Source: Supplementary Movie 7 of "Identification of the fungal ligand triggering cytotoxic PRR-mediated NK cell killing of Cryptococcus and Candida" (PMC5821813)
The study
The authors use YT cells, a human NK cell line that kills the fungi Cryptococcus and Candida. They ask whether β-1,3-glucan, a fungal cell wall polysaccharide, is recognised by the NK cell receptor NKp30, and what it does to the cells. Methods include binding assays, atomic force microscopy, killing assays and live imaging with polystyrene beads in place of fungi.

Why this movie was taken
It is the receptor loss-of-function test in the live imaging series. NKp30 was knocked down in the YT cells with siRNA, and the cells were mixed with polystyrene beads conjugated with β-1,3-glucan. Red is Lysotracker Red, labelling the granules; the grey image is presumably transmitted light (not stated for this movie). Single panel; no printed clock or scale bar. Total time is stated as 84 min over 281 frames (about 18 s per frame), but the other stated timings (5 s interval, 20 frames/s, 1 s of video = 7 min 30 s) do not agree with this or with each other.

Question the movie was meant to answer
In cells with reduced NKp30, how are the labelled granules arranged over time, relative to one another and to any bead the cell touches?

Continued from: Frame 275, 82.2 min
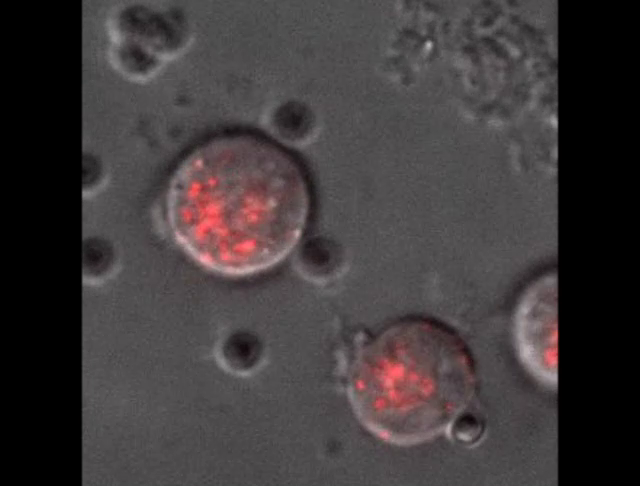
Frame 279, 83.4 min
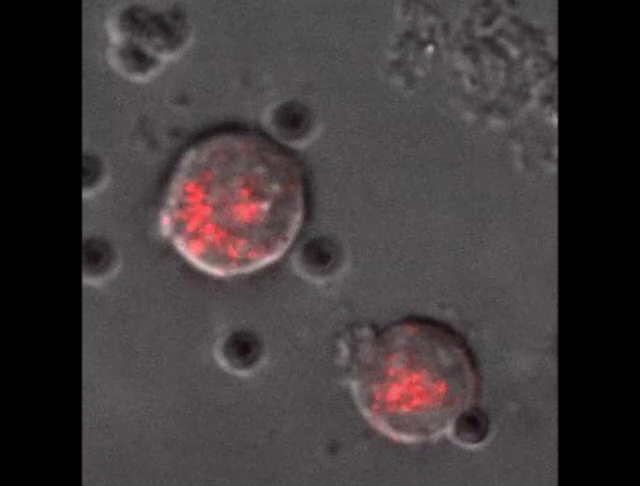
The smaller cell ends the sequence with another convergence that still does not reach its bead. Its loose granules pack into a dense, broad cluster by 83.1 to 83.4 min, shifting inward from the protrusion-facing half. The cluster's flat lower edge borders a smooth, granule-free region, perhaps a nuclear lobe that blocks further movement. Dynein probably does the gathering. However, the attached bead abruptly changes focus at 82.8 min while the other beads do not, so it moved in depth; if the cell rolled with it, rotation could have shifted the granules too. The lone granule near the bead fades by 83.4 min, leaving a clear gap.

The larger cell separates its granules again into a band away from both beads and a compact central group. It draws away from its lower bead and becomes angular, while its small ruffle or bleb opposite the beads condenses into a knob, suggesting cortical contraction unrelated to bead contact. The third cell leaves view. Granule clustering therefore remains possible, but lasting polarisation is not seen.

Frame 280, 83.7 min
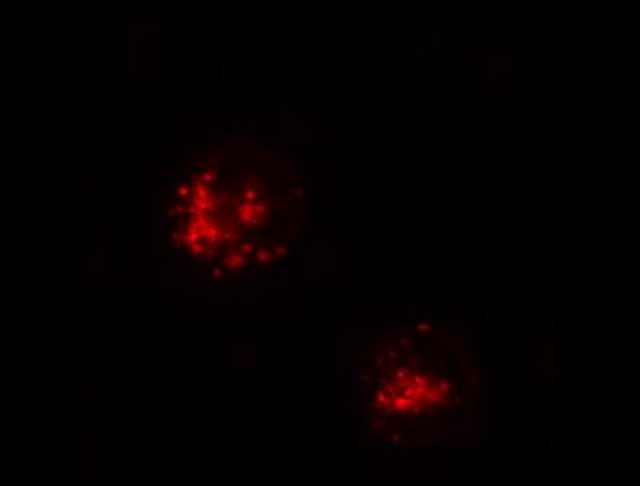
Both YT cells essentially keep the granule arrangement they had 18 s earlier. The transmitted-light image is absent from this frame, so the loss of the cell outlines and beads is not biological, and contact cannot be judged directly. Lysotracker alone shows the smaller cell's granules still packed into a broad central cluster, with a few outliers toward its upper and lower margins and none distinct at the bead's last position. The larger cell retains its band and separate central group. A short string of granules extends along its lower side toward the last position of the lower bead, but it was already faintly present and stops short.

Without the grey background, single granules stand out better, so the apparent extra scatter probably isn't new outward transport. Acidic granules can therefore still cluster after NKp30 knockdown, without stable delivery to a bead so far. Whether reduced NKp30 causes this requires comparison with control cells.

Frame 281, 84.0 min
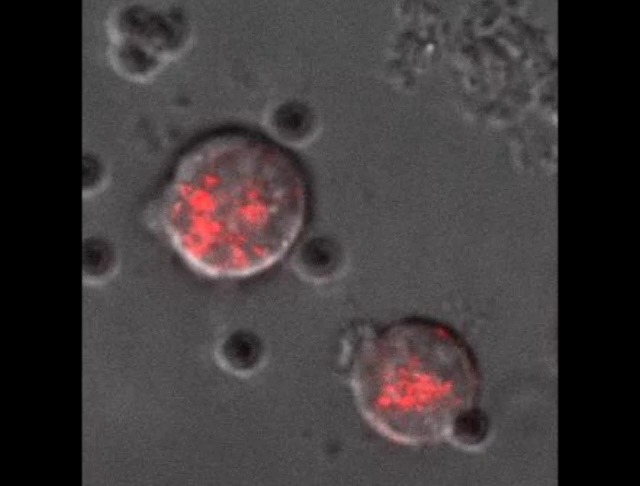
Both YT cells end with their granules grouped but not delivered to a bead, an arrangement that is essentially unchanged over these 18 s. The transmitted-light image has returned, so its absence was momentary. Contact can be judged again: the smaller cell still carries its bead tightly against the margin, while its dense central cluster stays separated from it by a granule-free gap. Its clearest outlier lies at the margin away from the bead, and may have slid along the cortex or be a different granule. The ruffled protrusion also persists, well away from the bead.

The larger cell keeps its band away from both beads and its separate central group. The string toward the lower bead looks shorter, but the returning grey background may hide its dim end, and that bead sits just off the membrane.

Clustering therefore survives knockdown here without stable polarisation, whether or not a bead stays attached.

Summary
NK cells carry acidic lytic granules that, in NK cells generally, dynein gathers at the microtubule-organising centre, which then turns toward an engaged target; whether dynein does this in response to fungi was still untested in a 2017 review [PMC5225108]. After NKp30 knockdown, these YT cells repeatedly gather granules but do not lastingly deliver them to a glucan bead. The smaller cell shifts its granules from the side away from its protrusion toward it by 7.5 min, loosens them by 12.9 min and regathers them by 19.5 min. Such cycles recur, with a dense cluster at 35.7 min, a straight file at 41.4 min, scatter at 54.3 min and a broad central cluster at 83 to 84 min. Its bead slides along the margin and sometimes indents it, while the protrusion extends and retracts, probably through actin. The larger cell's main group faces neither of its two beads and swings about 75° round the cell between 9 and 50 min, probably because the cell rotates, later forming a band plus a central group. The cell meets and leaves those beads repeatedly, while they hold their spacing to a cell-free bead. Some apparent dimming and scatter may reflect focus, and secretion is not shown.

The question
The granules alternate between loose fields, short rows and compact clusters, usually with outliers. None of these arrangements settles against a bead. The smaller cell's granules approach its bead around 33 and 76.8 min but withdraw, and their centre never lies more than about a quarter of a cell radius toward it. The larger cell's group lies about 70° from one bead and 160° from the other in the first 20 min, and about 145° and 125° by 50 min. The exceptions are single spots, at the smaller cell's bead from 72.0 to 72.6 min and beside a larger-cell bead near 79.5 min. The movie answers the descriptive question clearly for these two cells, in one focal plane: partial, reversible gathering without stable polarisation. It answers only partly whether NKp30 is responsible, because knockdown level and proof of adhesion are not shown. The companion movies help: unmanipulated and isotype-treated cells bring granules to a glucan bead by about 50 and 40 min and largely keep them on that side, which neither knockdown cell does in 84 min. Each is a single cell.

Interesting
First, the smaller cell's granules converge and disperse repeatedly despite persistent bead contact. Weak signalling may start gathering without sustaining it, or this may be ordinary motility. Its in-focus label varies about sevenfold, out of step with the larger cell, while the granules' spread stays near a third of the cell radius, so movement in depth may make up much of the cycle. Volumetric imaging of granules and the microtubule-organising centre, with control siRNA and uncoated beads, would test this.

Second, that bead travels about 110° round the margin, mostly between 20 and 45 min, to the side away from the protrusion. The protrusion swings the opposite way by about 38 min and returns by 48 min. Rigid in-plane rotation alone therefore fits poorly; cortical flow or bead rolling is possible. The displacement is certain, the mechanism speculative. Fiducial-marked beads and labelled actin could distinguish them.

Third, the larger cell often holds a band and a separate central group, as at 67.5 and 84.0 min. These might be lytic granules and other acidic organelles, or one population divided by the nucleus. The separation is moderately certain, the identities unknown. Perforin, LAMP1 and nuclear labelling in three dimensions would tell.

